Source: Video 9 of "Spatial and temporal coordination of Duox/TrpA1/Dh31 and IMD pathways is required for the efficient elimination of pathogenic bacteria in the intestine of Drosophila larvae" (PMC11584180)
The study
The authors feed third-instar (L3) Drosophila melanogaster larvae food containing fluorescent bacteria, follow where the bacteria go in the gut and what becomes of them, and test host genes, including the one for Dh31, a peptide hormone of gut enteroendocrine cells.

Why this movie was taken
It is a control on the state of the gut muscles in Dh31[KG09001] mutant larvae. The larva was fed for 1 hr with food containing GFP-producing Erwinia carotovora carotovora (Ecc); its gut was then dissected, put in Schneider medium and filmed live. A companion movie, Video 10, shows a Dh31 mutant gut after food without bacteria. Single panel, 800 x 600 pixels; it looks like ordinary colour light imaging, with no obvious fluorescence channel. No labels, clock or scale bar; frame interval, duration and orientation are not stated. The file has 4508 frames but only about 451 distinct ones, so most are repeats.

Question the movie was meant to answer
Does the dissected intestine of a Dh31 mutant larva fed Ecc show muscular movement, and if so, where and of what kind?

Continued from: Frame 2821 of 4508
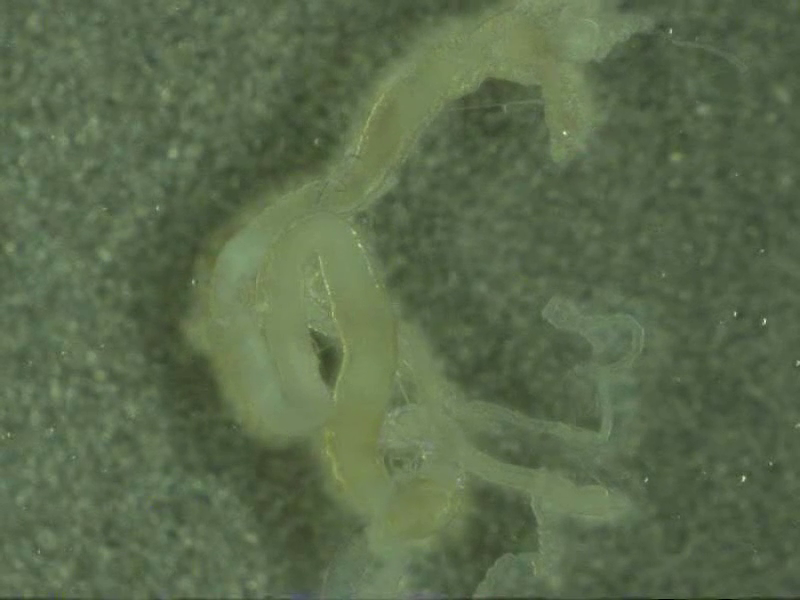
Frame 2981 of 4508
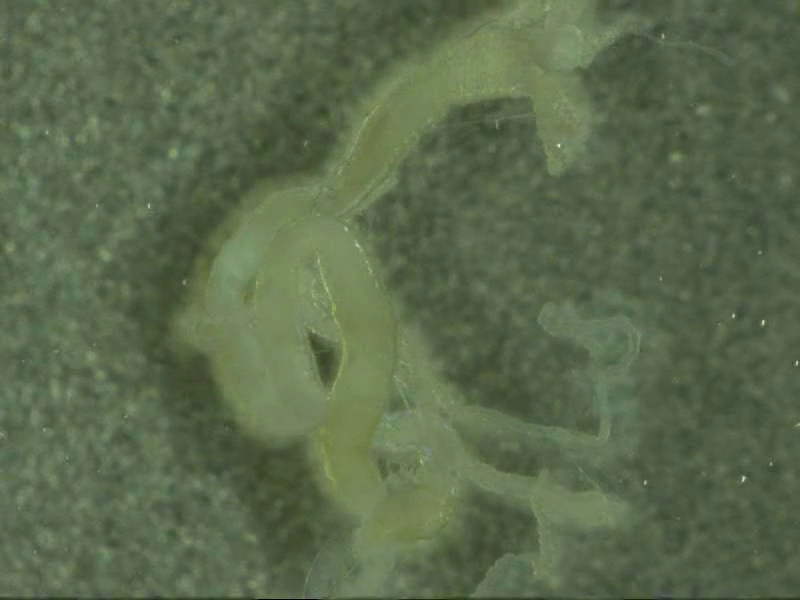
The anterior midgut muscle sends out four more waves, but they space out and weaken as the bout winds down. Each again starts beside the caecum and moves toward the coils, and the third fades partway along the limb. Between them the inner wall reopens to an arch, and the limb as a whole lengthens, so overall tension falls although waves continue. Local narrowing and longer-lasting shortening can therefore separate to some extent, perhaps because circular and longitudinal fibres are not equally engaged. The tissue tongue stays exposed through arches and kinks alike, so it probably follows a slower shift of the limb's base rather than each contraction.

The coiled midgut folds more sharply: its point protrudes, the wall above it becomes concave, and the cleft behind it reopens, so its earlier disappearance was reversible. The pale content of the outer loop now looks interrupted at this level, suggesting local circular narrowing or a fold between sliding loops. The brownish patch stays near the limb's base and the lower loop remains filled, without visible expulsion.

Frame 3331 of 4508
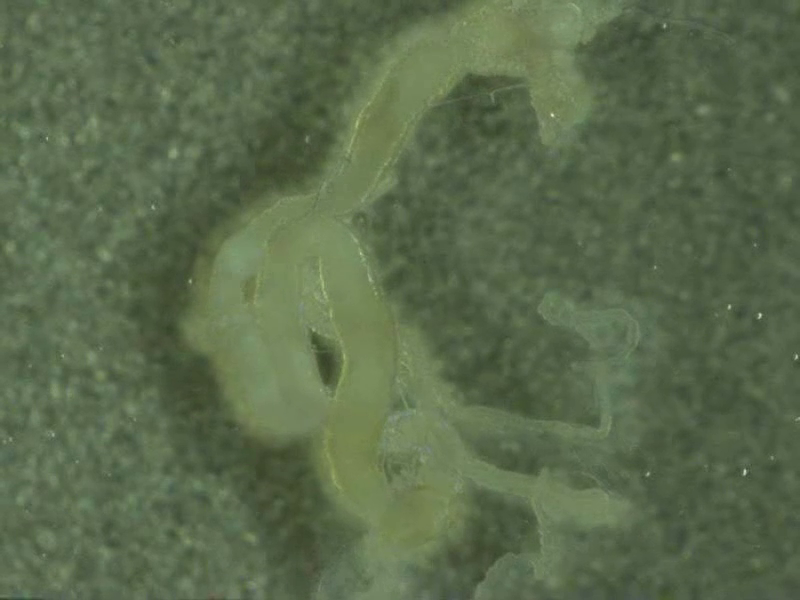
The anterior midgut muscle produces seven waves, with a short pause after the third and a stronger bout after it. Before the pause the limb stays long and relaxed between waves; afterward the waves come closer together, the limb shortens, and its outline becomes slim and scalloped. Each wave begins beside the caecum and moves toward the coils. The change from sparse waves on a relaxed tube to frequent waves on a shortened one repeats the pattern of earlier bouts, with circular and longitudinal fibres probably more engaged together at the end.

The coiled midgut partly unfolds: its point blunts, the wall above it becomes less concave, and the gap between the inner loops narrows as the neighbouring loop straightens. Pale content in the outer loop looks more continuous, so the earlier interruption was probably a reversible fold or local narrowing rather than a lasting block. The limb keeps its brownish patch and the lower loop remains filled, again without visible expulsion.

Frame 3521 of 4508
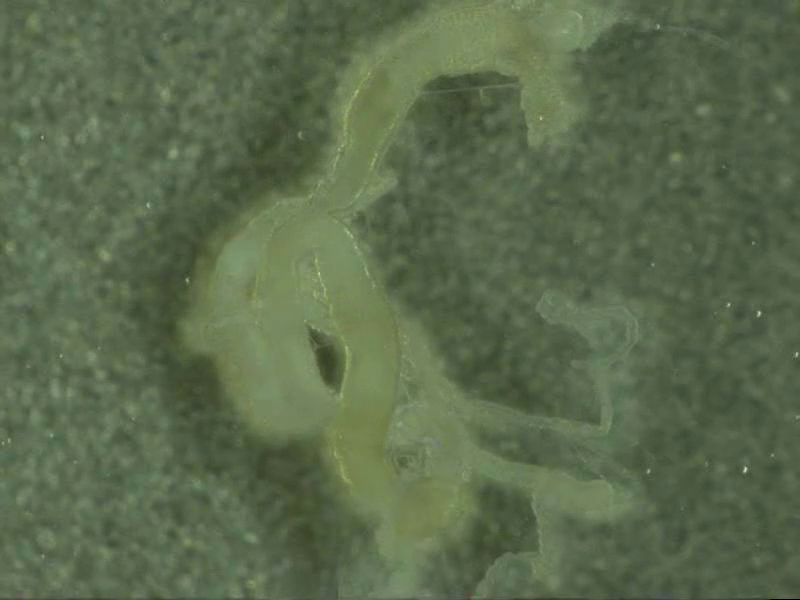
The anterior midgut muscle runs through six closely spaced waves, still without sign of tiring in this mutant gut. Each kink forms beside the caecum and moves toward the coils as the next prepares, and the limb stays shortened throughout. The limb's base bulges and slims in turn, probably because circular fibres relax, letting content fill that segment, and then tighten as a wave arrives. The caecum is finally drawn toward the coils, fitting longitudinal shortening.

The coiled midgut keeps its own timing. Midway its point shrinks almost flat and the groove between outer and inner loops opens; the point then returns and a crease crosses the outer loop again, suggesting renewed folding or local narrowing. One such slow change spans several limb waves, so it is not driven beat by beat from the anterior limb. The lower loop remains filled, without visible expulsion.

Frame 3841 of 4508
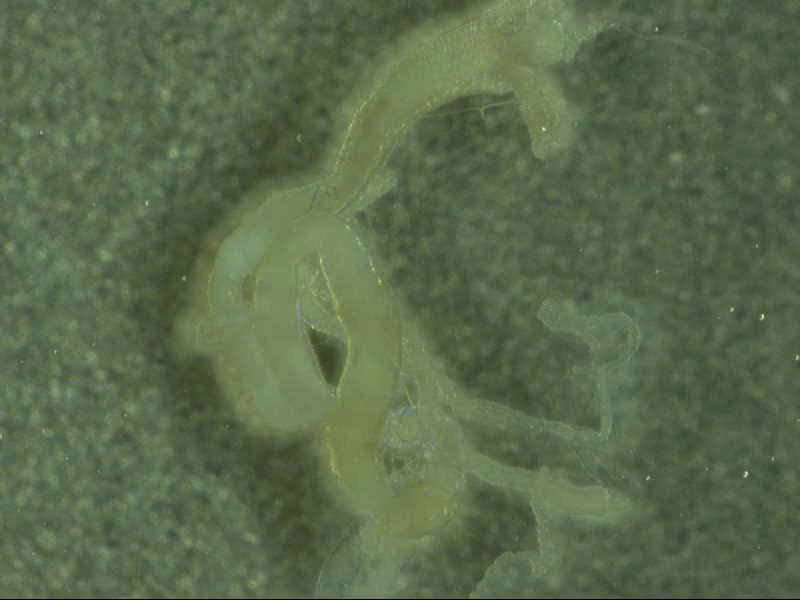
The anterior midgut muscle slows down: the earlier run finishes, four more waves pass at lengthening intervals, and the limb then rests with a broad arch to the end. The last two waves also travel more slowly than those within rapid bouts, though they still run from the caecum toward the coils. Longer gaps with slower conduction suggest that excitability of the muscle or its starting site falls before a pause. The limb widens, and the caecum slims into a finger as it swings away, probably because longitudinal and circular fibres release together.

The coiled midgut briefly unfolds in the middle of this stretch, as its knob shrinks and the groove between loops opens, and then refolds. Its crease is still present at the end and shows small changes while the limb is quiet, so this part of the gut is probably not simply moved by the limb. The brownish patch is compact during contraction and more diffuse during the arches, which fits local mixing or rotation. The lower loop shifts and its rounded end becomes more distinct, but it remains filled without visible expulsion.

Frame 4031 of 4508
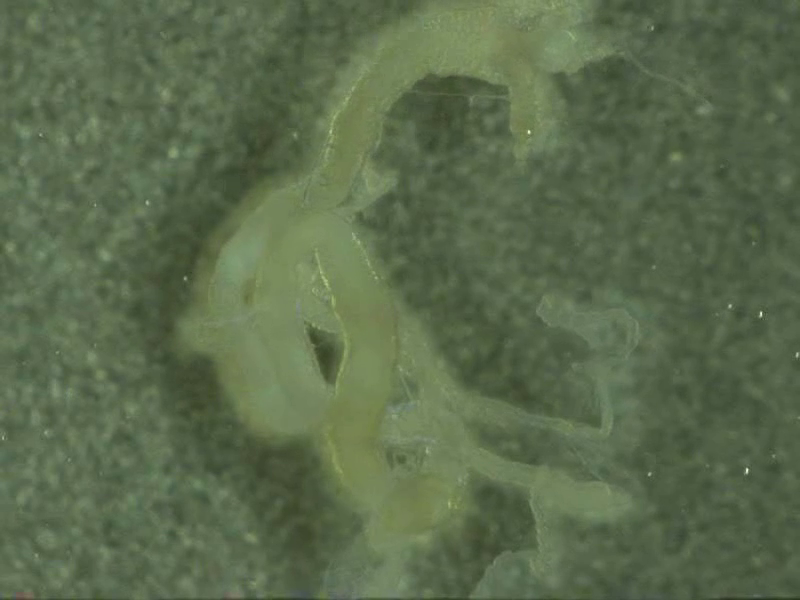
The anterior midgut muscle leaves its quiet phase and sends out five waves at regular, close spacing, again without lasting fatigue in this mutant. The open arch first kinks beside the caecum; the narrowing moves toward the coils and the next follows as it reaches the base. By the end the limb is slim and scalloped with its wall flattened. The pause before this bout was thus a halt in starting new waves, not loss of contractile power. The caecum narrows and is drawn toward the coils, probably by longitudinal shortening plus its own circular muscle.

The coiled midgut folds again: its point sharpens, the crease across the outer loop becomes stronger, and the gap between the inner loops narrows, fitting repeated folding or local narrowing. The tissue tongue splays away from the limb's base, probably as that base slims and shifts. The lower loop changes outline slightly but remains filled, without visible expulsion.

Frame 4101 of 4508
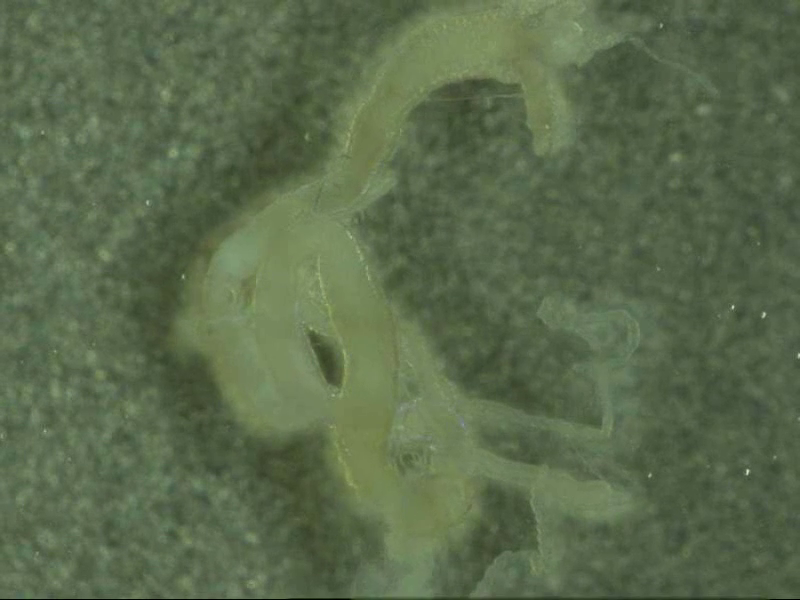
The anterior midgut muscle completes one contraction wave and then relaxes widely without normal Dh31 signalling. The flattened inner wall first eases into a shallow arch as the previous wave dies out. A kink then forms beside the caecum, broadens and moves toward the coils as a corner, before the wall opens into a smooth arch. In the final relaxation the caecum swings away from the coils and its tip becomes blunt, while the tissue tongue folds back toward the limb's base, probably as longitudinal tension falls.

The coiled midgut loosens too: the gap between the inner loops widens slightly and the cleft in the outer part becomes broader, most simply by loops sliding. The lower loop moves abruptly as the limb relaxes, and its rounded end becomes less distinct from the tissue around it. Sudden release of tension or a slip or twitch of the posterior gut fits this better than redistribution of food. I still see no content expelled.

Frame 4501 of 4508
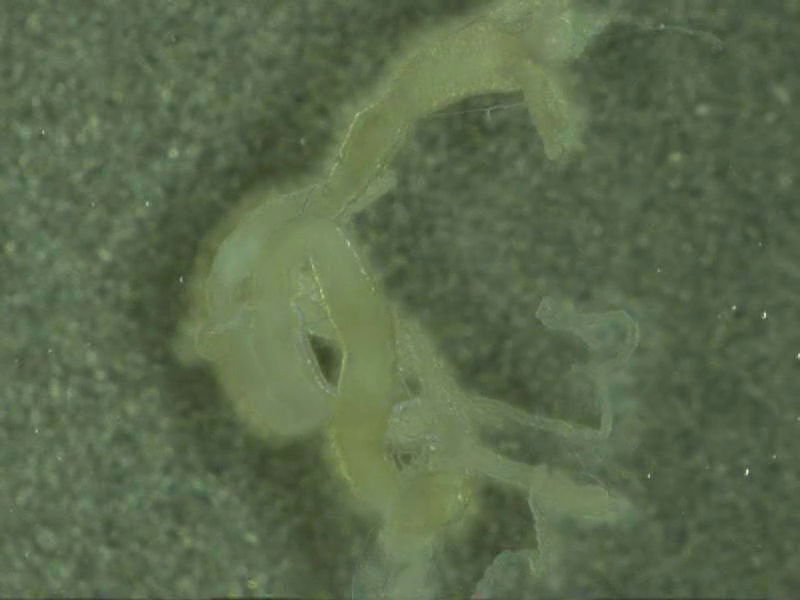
The anterior midgut muscle is still contracting as the movie ends, so rhythmic motility lasts throughout the recording without normal Dh31 signalling. Eight waves follow one another from the caecum toward the coils, the last of them running right to the limb's base. The limb then lengthens and rests with a smooth, sloping wall. A final wave starts beside the caecum after this pause and has reached the part nearer the coils in the last image, leaving the limb slimmer and its outer wall notched, probably as circular and longitudinal fibres tighten together.

The coiled midgut stays folded: its point becomes a blunt knob, the crease crosses the outer loop, and the gap between the inner loops shrinks, fitting sliding loops with possible local contraction. The lower loop's rounded end becomes distinct again, making its earlier fading more likely a reversible shift or rotation. It stays filled. The movie thus shows repeated contraction waves in this Ecc-fed mutant gut, but no visible expulsion; alone, it cannot say whether Dh31 loss or Ecc alters their rate or strength.

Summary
Striated circular and longitudinal muscles wrap the larval midgut, narrowing and shortening it to mix and move food. They can work without the brain, tuned by local nerves and peptides such as Dh31. In this isolated mutant gut, the probable anterior midgut sends out contraction waves from the first image to the last. Each begins as a narrowing beside the presumed caecum and moves toward the coils, crossing the visible limb (a little more than one tube width) in about 32 frames. About 96 waves can be counted, typically 32–48 frames apart, all running the same way. They come in bouts (for example 1550–1850, 2040–2300, 3860–4370) with pauses near 800–865, 1375–1475, 2315–2465, 3775–3855 and 4400–4450. The limb tends to be shortest, slim and scalloped when waves are frequent, and opens to a broad arch in most pauses. The outer coil, smooth at frame 1, forms a point by 831. It collapses and re-forms several times between 1250 and 1560, even while the limb rests. By about 2040 it has moved further along the coil, and it then persists with a crease. Posterior branches and the lower loop keep their form but jump occasionally (about 955, 1895, 2440, 4090). Brownish content shifts locally, but the lower loop stays filled and no expulsion is visible. Frames cannot be converted to seconds because the interval is unknown.

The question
Yes: the dissected gut of this Ecc-fed Dh31 mutant moves by its own muscle, mainly as rhythmic, travelling, peristalsis-like waves in the probable anterior midgut, directed from the caecum toward the coils. The coil shows slower folding that keeps its own timing. The answer is clear for presence, place and direction of the waves. It is open for transport, since no content is seen carried onward. The companion gut (Video 10, same mutant, no bacteria) shows similar waves in the same direction, at a median spacing of 32 frames against 40 here. With one gut each and unstated frame intervals, this shows that wave motility occurs in both conditions, not whether Ecc changes its rate. In other work, Dh31[KG09001] larvae have far fewer contractions in the junction between anterior and acid midgut (1.6 per minute against 10.1 in wild type), and when the Dh31 cells there are ablated motility elsewhere in the midgut appears unaffected (PMC2933646). Waves in the anterior limb therefore do not contradict a local Dh31 requirement. Without a wild-type gut, a loss of one component cannot be excluded, and without GFP the bacteria cannot be followed.

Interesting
1. Waves start beside the caecum after every pause and space out before some pauses. A pacemaker-like site near the presumed proventriculus probably drives coupled muscle. I am confident of the order and direction, less so of the origin. Calcium imaging in visceral muscle, with cuts beside the caecum or nerve block, would test this.

2. The limb's waves fade near its base, and the coil's small pulses do not keep time with them. The base could be where conduction is weak, perhaps the junction region, whose peristalsis needs Dh31 in other work; or the tight bend could only hide the wave. I hold this loosely. Calcium imaging across a straightened junction in mutant and control guts would separate these.

3. The coil's fold appears, collapses and shifts along the loop. Activity during limb pauses favours local contraction, but sliding loops are not excluded. Imaging a straightened gut with and without muscle relaxant would decide. Tracking ingested beads or GFP-producing Ecc, dissected and intact, would show whether any of these movements carry content.

